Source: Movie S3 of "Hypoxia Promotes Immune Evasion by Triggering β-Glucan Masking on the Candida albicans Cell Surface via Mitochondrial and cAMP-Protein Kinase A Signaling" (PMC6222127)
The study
The authors grow the fungal pathogen Candida albicans with normal or low oxygen, examine its cell wall and surface, and test how innate immune cells respond to it.

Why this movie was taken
It is part of the phagocytosis assay comparing yeast grown in normal or low oxygen. Wild-type C. albicans (SC5314) were grown for 5 h in low oxygen (closed flasks under nitrogen), fixed with thimerosal, and mixed with mouse (C57BL/6) bone marrow-derived macrophages at 3 yeast per macrophage. The yeast are dead and should not grow or bud further. Single greyscale panel; no fluorescent marker is mentioned for this assay. Spinning disk microscope, one image per minute; the printed clock (h:min:s) runs from 0 to about 1 h 56 min. Some frames in the file are repeats. No scale given. The frames do not name the growth condition; it comes from the caption and file number. Normal-oxygen yeast are in other movies.

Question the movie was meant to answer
Do the macrophages contact and take up these yeast, how many, and when?

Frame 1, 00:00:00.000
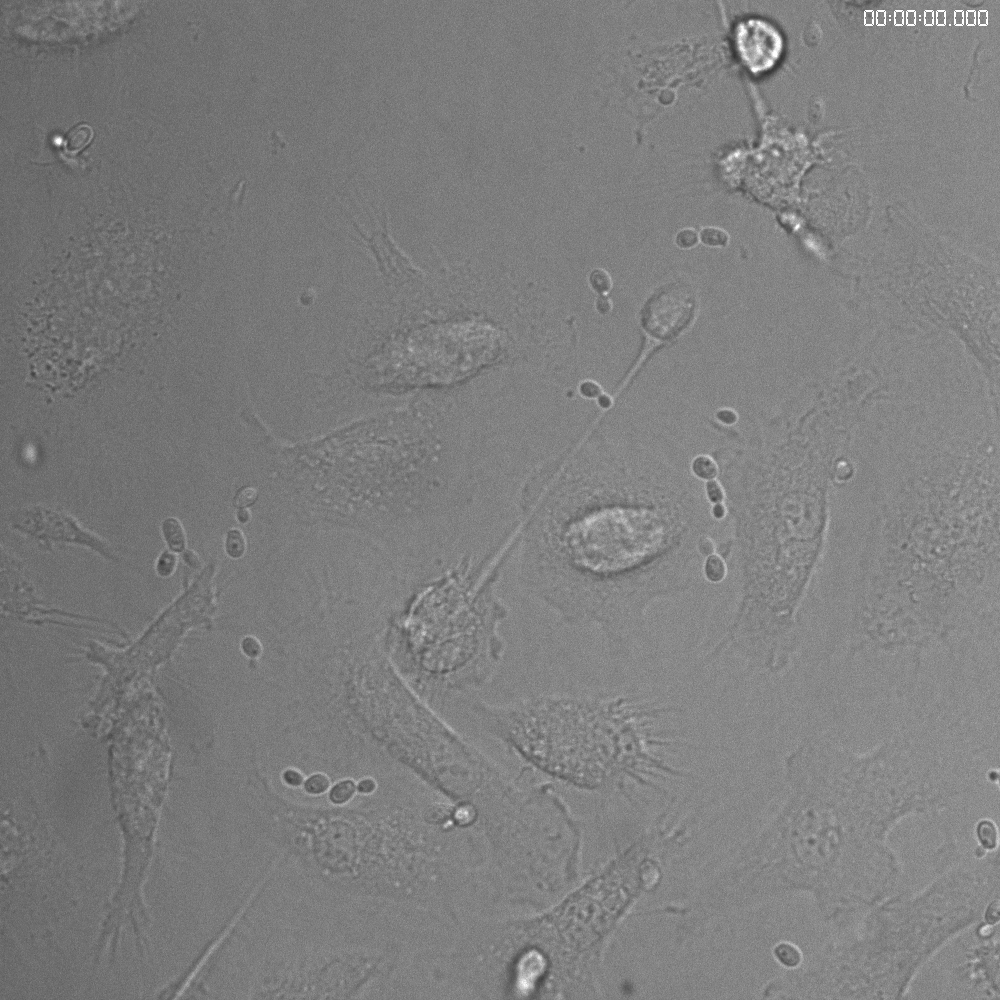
Macrophages find yeast by crawling and probing with ruffles and filopodia. When receptors bind the fungal wall, actin drives a membrane cup around the particle and seals it into a phagosome. In other work, Dectin-1 binds wall β-glucan, which an outer mannan layer can hide, so low-oxygen growth could change how readily these yeast are recognised. Because the Candida are dead, any change in their position must come from macrophage pulling or passive drift, and the assay reads recognition and uptake without fungal growth or escape. Transmitted light shows neither receptors nor exposed glucan.

At time zero, most yeast appear free. They are compact ovals with crisp walls, many fixed as mother-bud pairs or short chains, which a macrophage would probably have to engulf as one long particle. The macrophages are adherent and vary in shape: some are flattened around a thick, granular centre, others are elongated, spiky or drawn into long processes. One budded yeast lies against a long process near the centre, and a cluster sits at the tip of an elongated cell, but overlap alone does not prove binding. A chain and a pair lie between two spread central macrophages, within easy reach. I see no convincing phagocytic cup yet, though some refractile bodies on macrophages could be earlier captures or debris.

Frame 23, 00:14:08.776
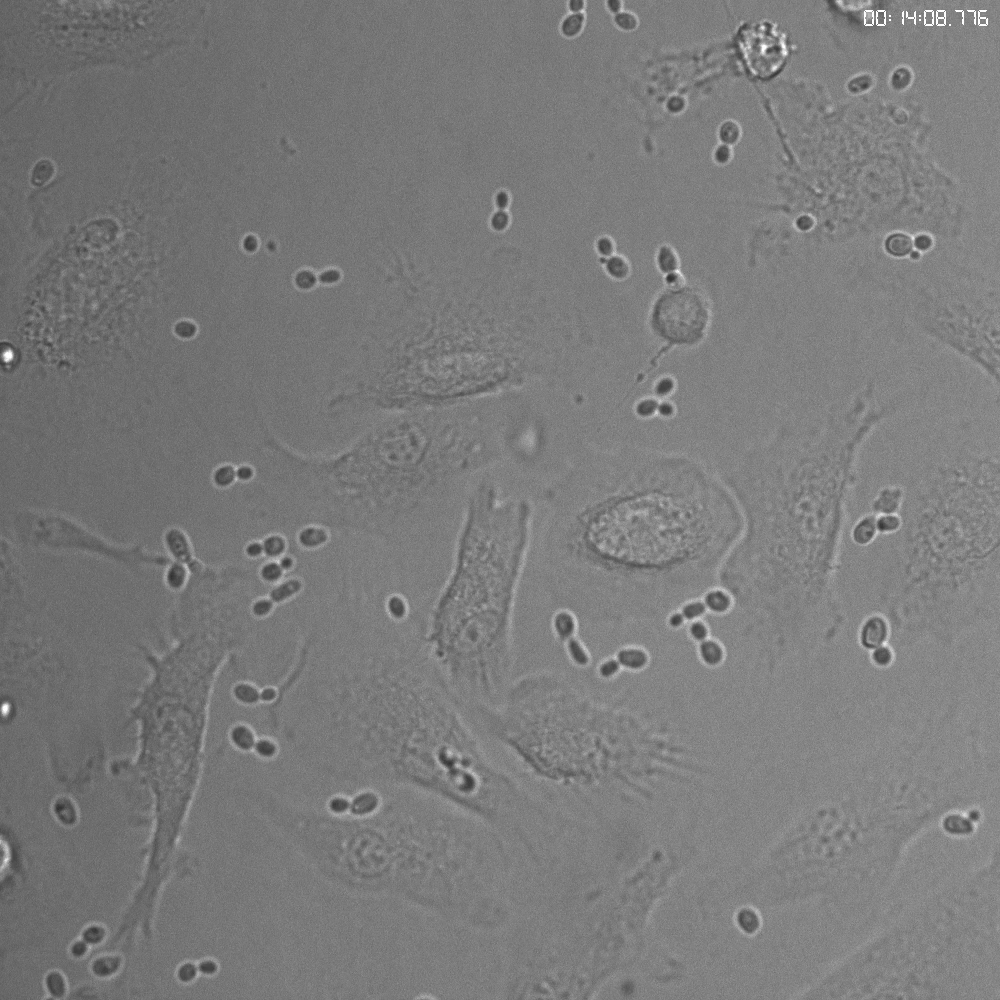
The macrophages are remodelling and making contact, and one has probably taken up its first cargo. The elongated lower-central cell carries a bright, refractile group of budded yeast at its margin; between about 6 and 8 min the group compacts and turns dark, and by 11 min it is a fixed, high-contrast cluster well inside the outline. Dead yeast cannot sink into a cell, so the macrophage probably drew them down from its surface into phagosomes, though yeast trapped beneath it would look similar. Elsewhere, J774 macrophages engulf bound yeast in about 7 min on average (PMC3305454).

Because the Candida are dead, the many extra yeast must be settling or drifting in. The ruffled macrophage at upper right flattens into a broad lamella, and the large central cell pushes a curved, ruffled margin toward a yeast chain, probably by actin polymerisation.

The rounded cell's long tether thins to a beaded stub. From about 5 min its body keeps contact with one budded pair, which pivots against it, while another pair touches and then leaves, so contact alone does not ensure capture. To the left, a thin macrophage extends its process until it reaches a three-celled budded group at about 11 min, with no clear cup yet.

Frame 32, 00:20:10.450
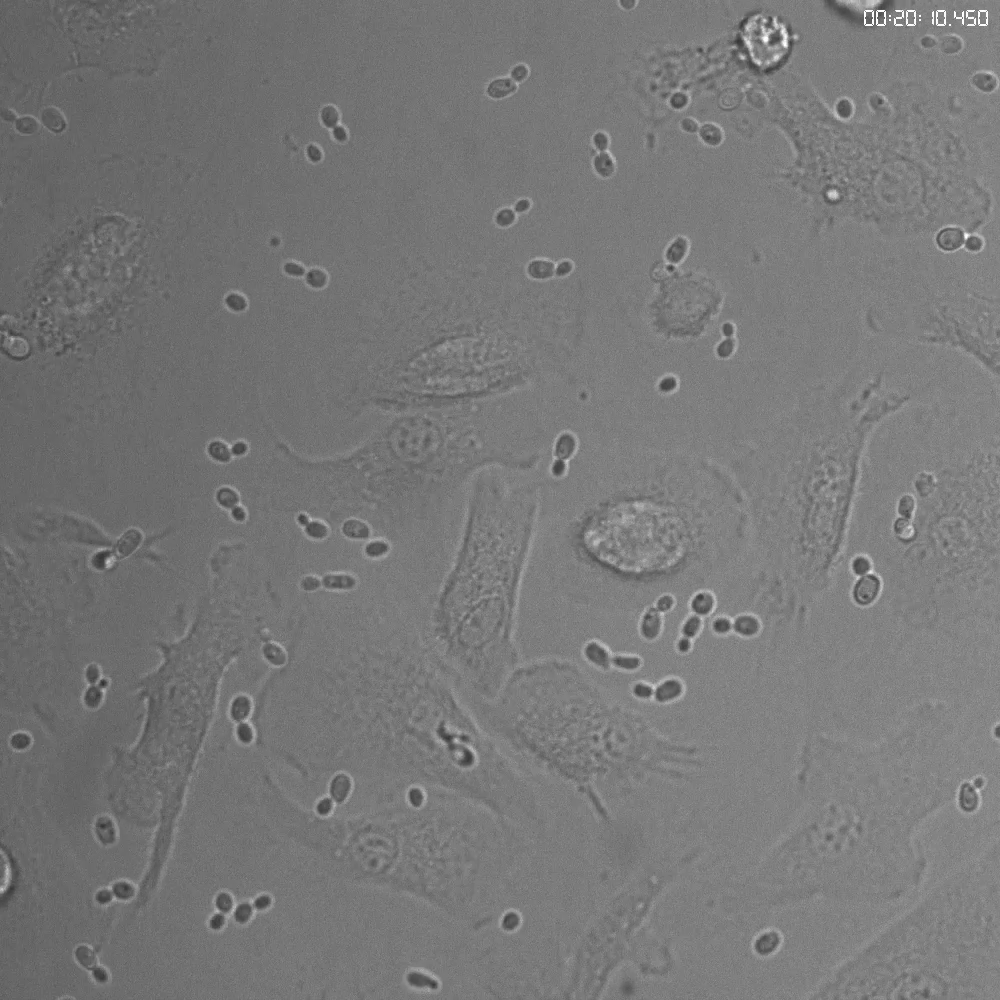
Several macrophages now hold yeast rather than merely touching them, but holding is not yet engulfment. The thin macrophage at left draws the three-celled yeast group at its tip about three yeast-lengths back toward its body in six minutes, the group pivoting as it goes, while fine processes reach past it. Dead Candida cannot move themselves, so the macrophage is probably pulling by actomyosin contraction.

The rounded macrophage fully withdraws its tether and spreads into a ruffled disc. It keeps its budded pair; the yeast nearest it is pale, as it has been on and off since first contact, so tilt or lifting at the cell edge explains it better than a new cup. A yeast at the far-right macrophage's edge brightens too. The cluster in the elongated lower-central macrophage stays put while free yeast shift around it, which strengthens the case for internalisation. A yeast at the tip of the macrophage near the lower border had dwindled to a small dark spot by 14 min and is gone by 16 min; whether it was taken up or released cannot be told.

Capture remains selective: a pair touches the large central macrophage for a couple of minutes, then drifts off, and that cell's curved ruffle fades without seizing the nearby chains.

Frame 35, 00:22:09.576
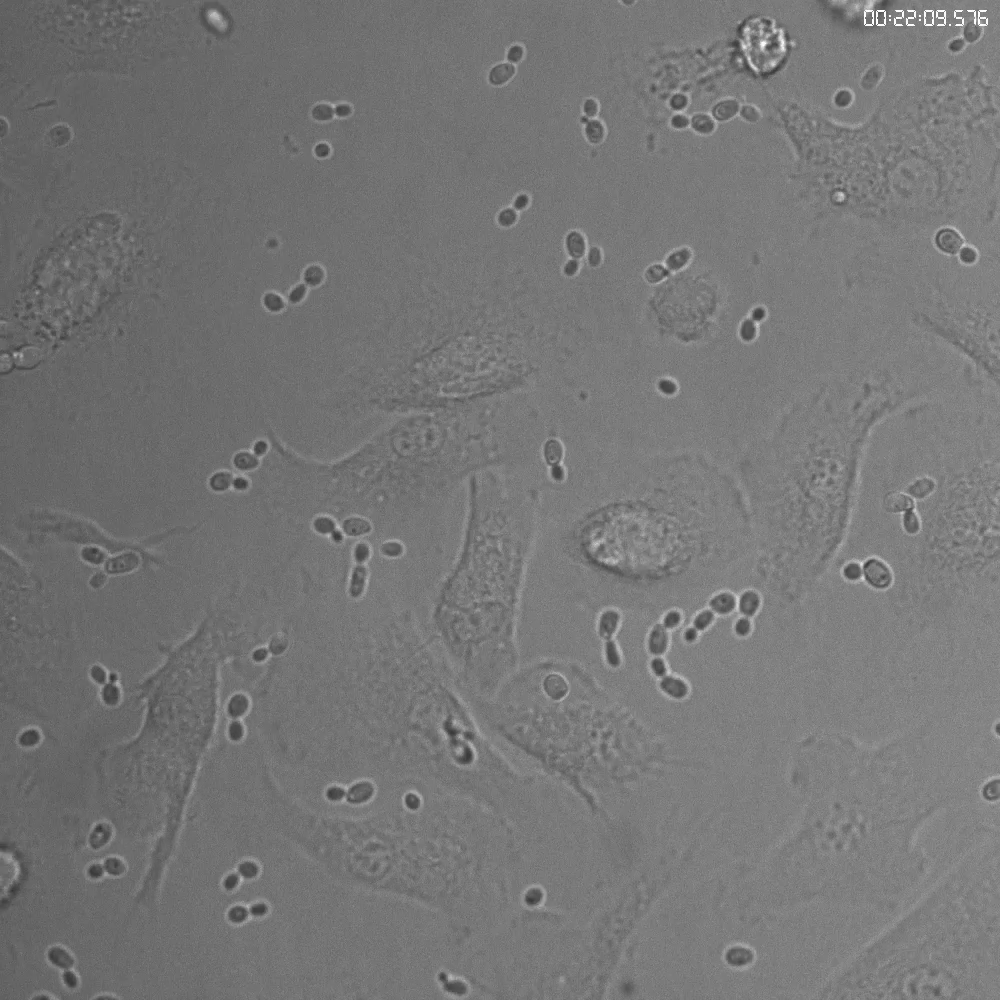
Uptake advances little in these two minutes. The yeast beside the rounded macrophage now shows an ordinary dark wall as its pair pivots, so its pallor was not lasting cover by membrane; pale, ringed yeast near the bright rounded cell at upper right darken in the same way. The macrophage still touches its pair, but engulfment is unproven.

The thin macrophage keeps its three-celled yeast group at its process while extending a longer filament past it. As the group swivels flat, its small third member comes back into view; it had been turned on end. The group is therefore loosely held and free to rotate, which argues against a closed cup.

A ringed, yeast-sized body appears over the thin margin of the spiky macrophage next to the lower-central one. It could be a yeast landing on top or a large vacuole, and needs to persist before counting as uptake. In the lower-central macrophage, the captured cluster still holds its place, while free yeast gather into longer chains, probably by passive drift and sticking.

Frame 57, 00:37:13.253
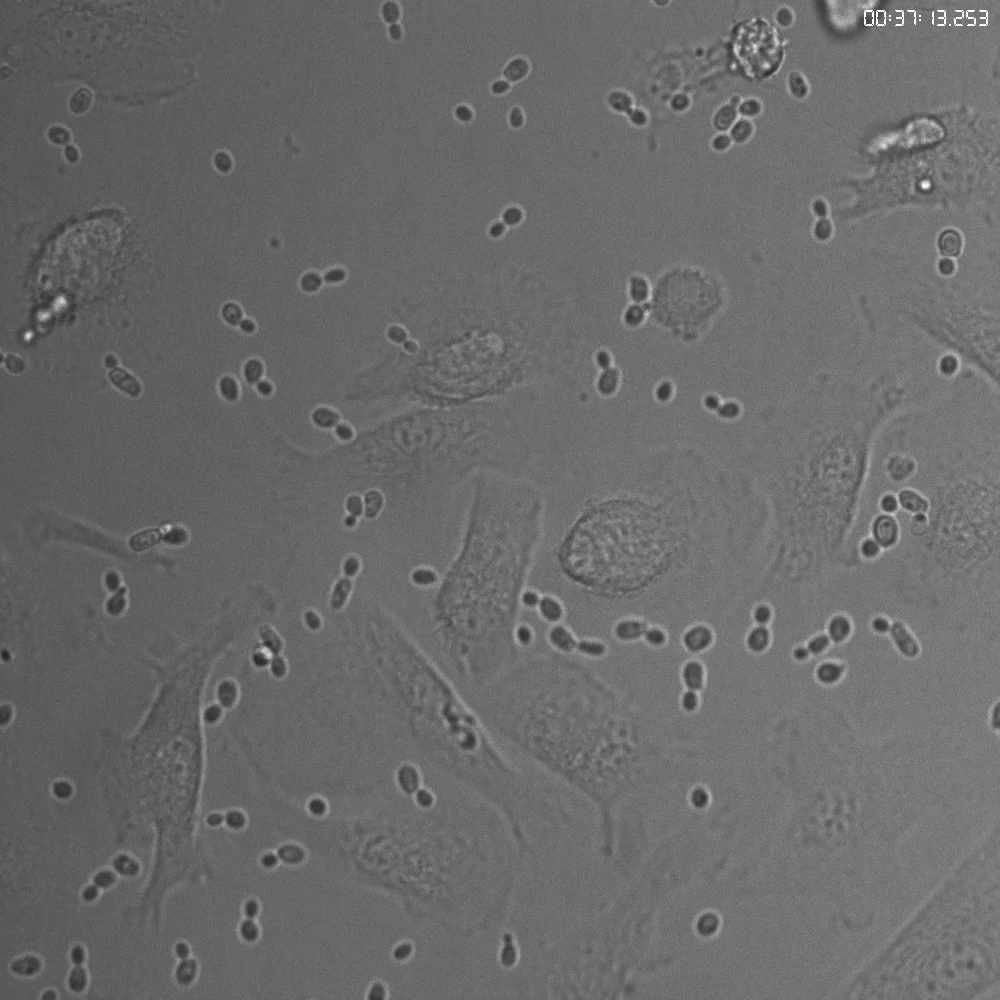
Binding is outlasting engulfment: macrophages keep hold of several yeast for minutes, but I see no clear new phagosome close. The rounded macrophage has held a budded pair for over half an hour, far longer than the roughly 7 min in which J774 macrophages engulf bound yeast on average (PMC3305454). The pair pivots around the edge and turns pale and dark again without going inside, so it is tethered, perhaps by too few engaged receptors to drive a full cup. The far-right macrophage similarly keeps yeast tumbling at its margin.

The strongest candidate for uptake remains the cluster in the elongated lower-central macrophage. That cell pushes a broad, thin lamella out on one side while its opposite edge stays straight, yet the cluster stays almost fixed beside the straight edge, as phagosomal cargo would.

The ringed body over the neighbouring spiky macrophage left its margin within about a minute and became an ordinary dark yeast beside a chain, so it was only passing over. The thin macrophage keeps its same yeast group at the tip. Bright bodies over the lower end of the far-left macrophage form a chain that swings and bends, so they are probably yeast lifted onto its surface.

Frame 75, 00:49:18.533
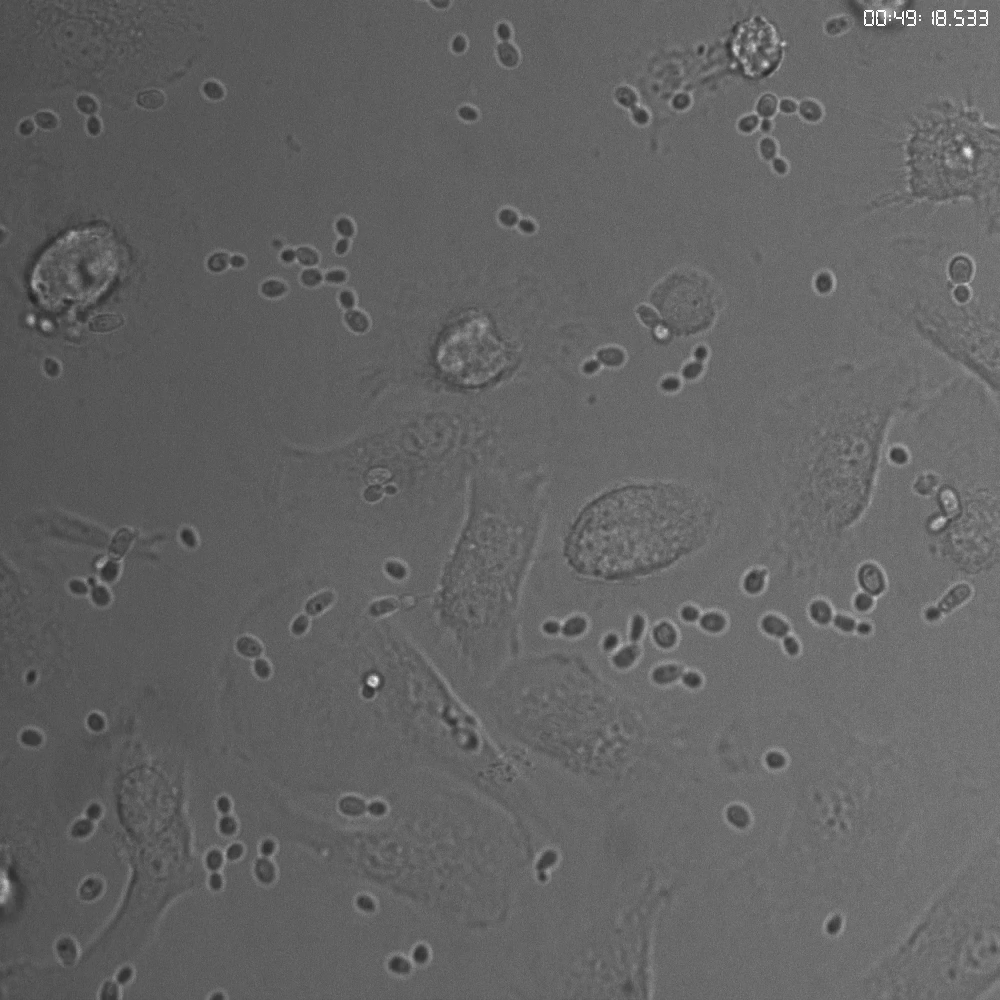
The macrophages are reeling in bound yeast, though most cargo still looks surface-held. The clearest case is the lower-central macrophage: a small high-contrast yeast cluster near its thin outer margin moves steadily inward over several minutes toward the cell body. Dead Candida cannot crawl, and neighbouring free yeast shift irregularly, so rearward actin flow probably carries it. The older cluster stays within the cell, supporting internalisation.

The rounded macrophage still only tethers its pair, now with one yeast bright and the other pale. The far-right macrophage keeps its pair at its edge as both yeast brighten. Tilting or lifting could explain this, so neither is proven uptake. The tall central macrophage now has a fine strand reaching a budded yeast, probably a filopodial capture. The thin macrophage holds several yeast at its tip.

Other macrophages contract: the upper-central cell rounds up, the lower-left one withdraws its long upper process, and the upper-right one becomes compact and spiky, without obvious new cargo.

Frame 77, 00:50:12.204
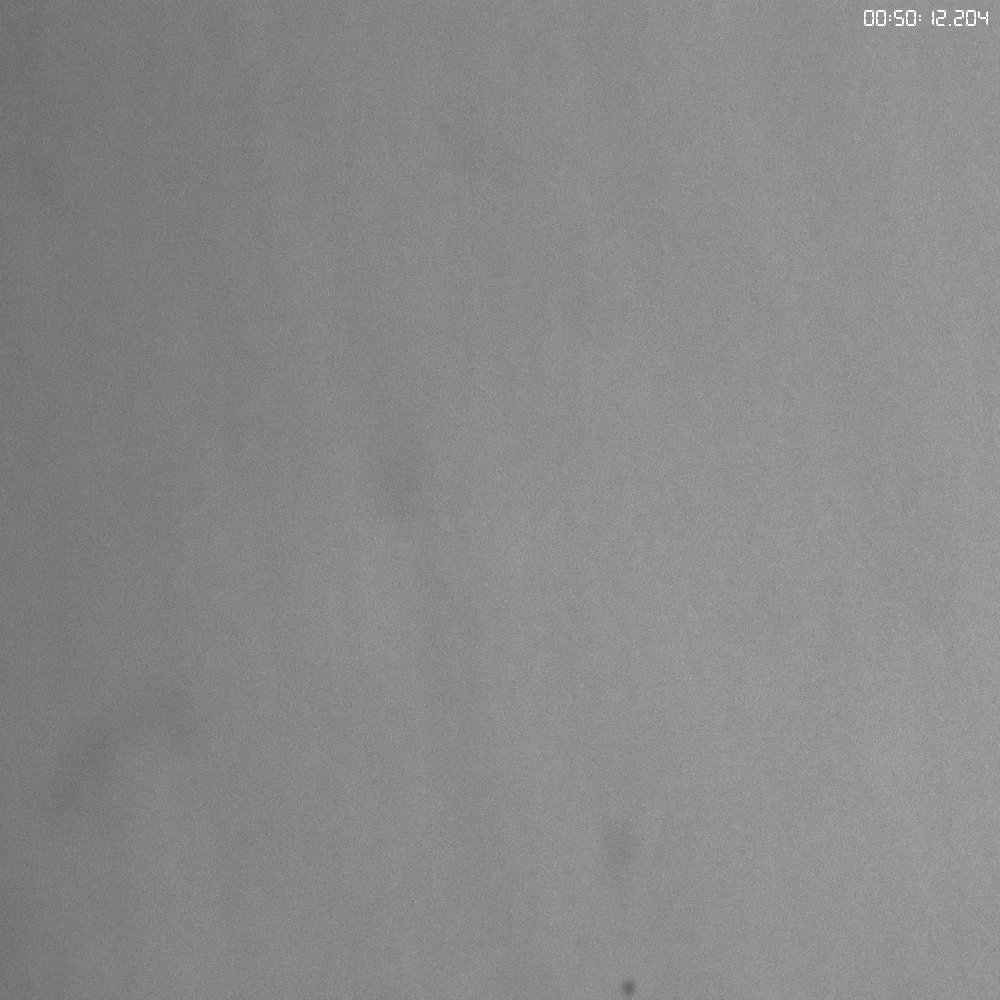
The frame gives no readable information about the macrophages or yeast at this minute, because the focal plane has almost certainly jumped away from the cell layer. Every macrophage and every yeast disappears together within 54 seconds, leaving only a few vague shadows. No biological process would do that: engulfment, detachment or lysis would strike cells one by one and leave bodies or debris, and the walls of dead Candida would not dissolve that fast.

The macrophages are probably still crawling and pulling on their cargo unseen, so no uptake or release can be scored here. The small cluster being carried inward by the lower-central macrophage, and the pairs held by the rounded and far-right macrophages, need to be found again by position and shape once focus returns. Until the focal plane is shown to match the earlier one, a yeast that looks paler or brighter afterwards should not count as newly engulfed.

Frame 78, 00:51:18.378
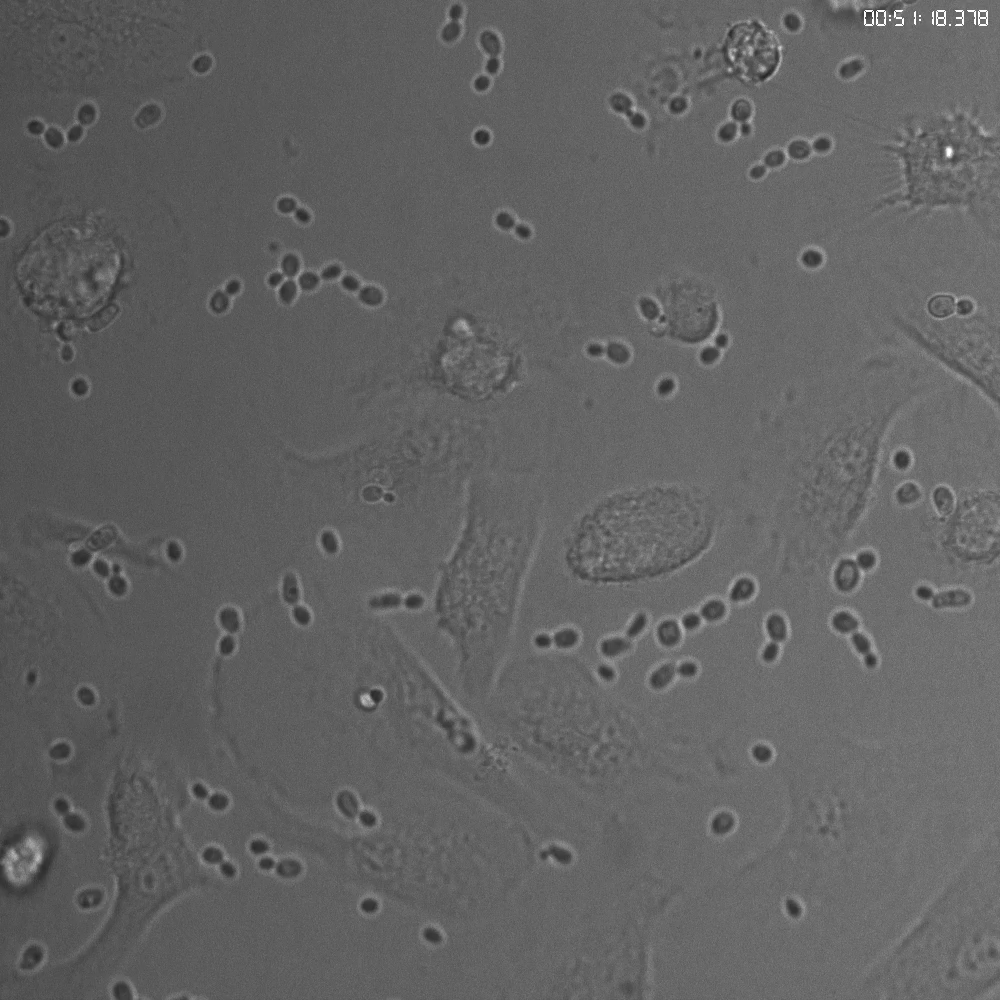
The macrophages and their cargo come through the focus loss in place, so the gap hid the cells without any mass release or lysis. The elongated lower-central macrophage still carries its dark cluster deep within its outline, which keeps it the best candidate for internalised yeast. The rounded macrophage has yeast on two sides of its margin, still outside its body, and the far-right macrophage keeps one against its edge.

Several yeast touching macrophages are pale and ringed, including one overlying the thin macrophage's process and one under the rounded far-left cell, while most free yeast are dark. Because both kinds share this frame, a uniform focus shift cannot explain the difference; these yeast are probably lifted, tilted or partly covered by membrane, but I cannot call them engulfed. A fine strand runs from a budded pair toward the broad lower macrophage, perhaps a filopodial tether. Most yeast remain free, so uptake is still sparse.

